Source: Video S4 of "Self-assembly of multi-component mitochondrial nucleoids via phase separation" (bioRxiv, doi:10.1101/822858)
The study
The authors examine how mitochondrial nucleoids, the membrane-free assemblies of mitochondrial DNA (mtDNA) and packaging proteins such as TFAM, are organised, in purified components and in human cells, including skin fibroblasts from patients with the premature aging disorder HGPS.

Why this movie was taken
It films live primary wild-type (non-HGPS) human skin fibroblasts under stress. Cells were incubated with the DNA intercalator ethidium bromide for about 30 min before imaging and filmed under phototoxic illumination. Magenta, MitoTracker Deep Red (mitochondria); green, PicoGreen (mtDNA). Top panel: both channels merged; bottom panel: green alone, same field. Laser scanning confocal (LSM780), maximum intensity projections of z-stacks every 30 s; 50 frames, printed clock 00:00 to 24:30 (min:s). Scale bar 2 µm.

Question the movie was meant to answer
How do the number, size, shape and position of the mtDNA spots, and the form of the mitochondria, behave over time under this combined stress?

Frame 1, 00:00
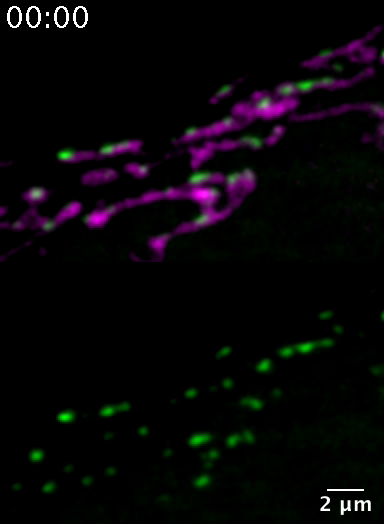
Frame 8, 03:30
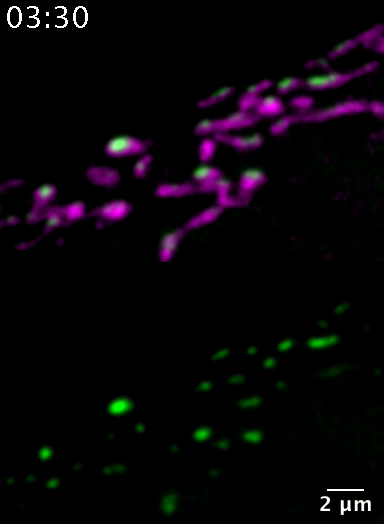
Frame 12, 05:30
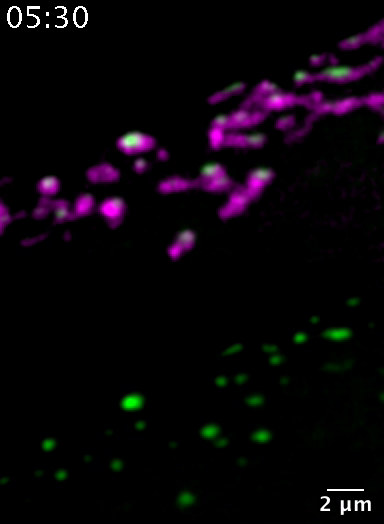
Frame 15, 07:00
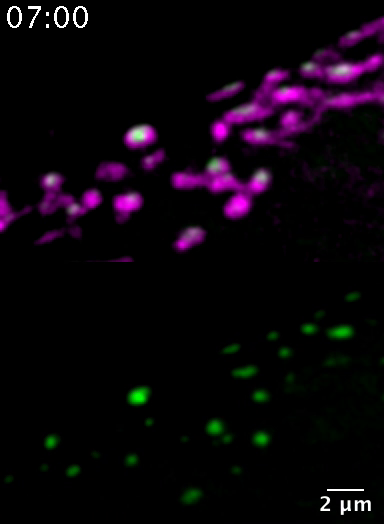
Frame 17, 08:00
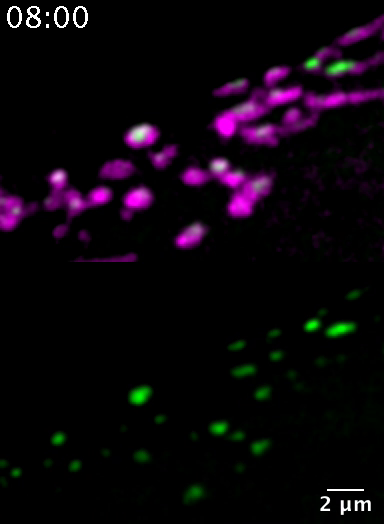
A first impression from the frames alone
The free end reels in about 3 µm and gathers its nucleoids into one lasting ovoid within a minute. Seen: the bright terminal nucleoid sits at the end of a thin, weakly stained tubule at 00:00, is close to its neighbouring pair by 00:30, and all form one ovoid by 01:00. The free end moves while the end facing the network stays roughly in place. A faint thread to the network is still visible at 00:30, so full severing does not precede the approach. The notes report PicoGreen conserved within about 5%. The ovoid then stays single to 24:30. Inference: one-sided membrane retraction delivers the nucleoids, and fusion of a cohesive, liquid-like body then keeps them together. Transport and material coalescence may be two separable steps.

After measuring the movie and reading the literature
Mitochondrial tip shortens as its DNA clumps gather
In one stressed human skin cell, the end of a small mitochondrion pulls in by about 2 micrometres within a minute while the DNA clump at that end travels about 2.7 micrometres to two neighbours, and they then look like one clump for the rest of the film.

What cannot be tested comes first: there is no 3D stack, no unstressed control, no perturbation, and no test of mixing inside this clump. Cause and fusion stay inferred.

The event itself is real. At 00:00 a mitochondrion about 4.5 µm long carries one bright mtDNA spot at its free end and two touching spots nearer the network. By 01:00 it is about 2.7 µm long, wider, and holds one bright clump. Drift is about 2 px per frame, far below the 38 px moved by the tip.

The first reader's distance needs correcting. The membrane end moves about 2 µm; the terminal nucleoid about 2.7 µm. The inner pair and network-facing end hardly move, so shortening sits in the thin stretch between outer and inner nucleoids. The MitoTracker sum is kept. In the first 30 s tip and nucleoid move together; in the next the nucleoid moves twice as far and ends 0.5 µm behind the tip. Shortening can match at most about two thirds of the approach.

The thread claim is weak. Its signal nearly vanishes in places already in frame 1, is clearer in frame 2, may be broken in frame 3 and is gone in frame 4; it may partly belong to a neighbour.

PicoGreen is kept within about 8% over the first four frames, but pixels are clipped, and later values range from 60k down to 26k. The clump stays single to the end, not as a sphere.

Does retraction cause merging? Of six merging events I inspected by eye in five movies, two show clear end shortening: this one and one in S3, where the tip and outer nucleoid move about 0.8 µm in a minute, though that tip later moves partly back out and drift is poorly controlled. In the same movie the upper-right pair merges while a membrane tip stays behind, and S1 merges without clear retraction. Shortening is at best one route.

Is the clump a fused liquid? Not shown. The upper-right clump rounds, stretches into two lobes and rounds again; discrete nucleoids in swollen mitochondria are published. TFAM mixing was shown in HeLa cells.

The source paper reports the merging and cites this video; I found no end retraction in the text searched or Figures 1 and 4, and did not view the supplementary figure pages. The nearest opened paper describes extending and retracting tubules that carry nucleoids. What is left as new is a measured sequence in two events: a new case of a known kind, of modest interest.

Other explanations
1. Nucleoid attraction or sliding inside the tubule is the main driver, membrane follows (about 30%). For: nucleoid outruns the tip; the upper-right pair merges in frames 18-20 while a magenta tip stays behind; S1 merges without clear retraction. Against: in frames 1->2 tip and nucleoid both move 24 px.
2. Overlap or tilt in z (about 10%). Against: stays single to 24:30 and the body widens. Not excluded for frames 1-3 alone.
3. Remaining 5%: other. Subtypes that cannot be separated here: motor-driven withdrawal of a dynamic tubule (described in a check, no microtubule data here) and elastic recoil after release of either end (thread weak in frame 1 and possibly broken by frame 3; release of the free end before frame 1 unseen).
Separate question, why the clump stays single: confinement or packing about 45%, material fusion about 55%, undecided. For packing: the upper-right clump goes round (aspect 1.3-1.4, frames 23-26), stretches to about 2.5-3.6, mostly with two peaks (frames 34-48), then is round again by frame 50; swollen A549 mitochondria keep discrete nucleoids. For fusion: TFAM mixing after a merge in HeLa, not this cell.

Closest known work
Source preprint 10.1101/822858 (passages opened): same merging, same movie; does not describe membrane shortening in the passages read.
PMC7478960 (opened), nearest for the mechanism: thin tubules extend and retract by KIF5B and carry nucleoids, 88% of which end at the tip; it names retraction as one way a nucleoid reaches the tip. Differs: distribution of nucleoids, not gathering into one clump.
PMC5595809 (opened): nucleoids in one mitochondrion attach, move together and detach, independent of fission and fusion. Differs: reversible, unstressed.
PMC7993880 (opened): swollen A549 mitochondria hold discrete, unfused nucleoids; lists intercalator-induced swelling with nucleoid aggregation as known.
PMC11853634 (keyword search; abstract): phototoxic pearling in fibroblasts; no nucleoid passage found.
PMC13627768 (keyword search): pearling review; no retraction or coalescence passage found.
PMC7957436, the EMBO J version: not in the open collection.
Left as new: only the measured sequence, outer nucleoid carried with a shortening end onto still inner ones, in one event here and one in S3.

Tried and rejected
Drift: about 2 px per frame, too small for 38-54 px. Splice: frame differences are smooth. Loss of the distal segment: not supported, MitoTracker sum kept. Uniform contraction: rejected, terminal-to-inner distance goes 44 -> 21 px -> 0 while the inner nucleoid's distance to the inner end changes little. The fitted ellipse length (5.2 µm) overstates the length; the end-to-end value (about 4.5 µm) is used. Fork-to-tip length in S3 failed because the fork point jumped; positions were used, with poor drift control. Mitochondrial mask sums after frame 4 often include the neighbour and were not used. Peak counting inside the ovoid is uninformative where clipped. The count of 6 events (left and upper-right here; one each in S1, S2, S3, S10) is by eye, not a blinded or exhaustive count.

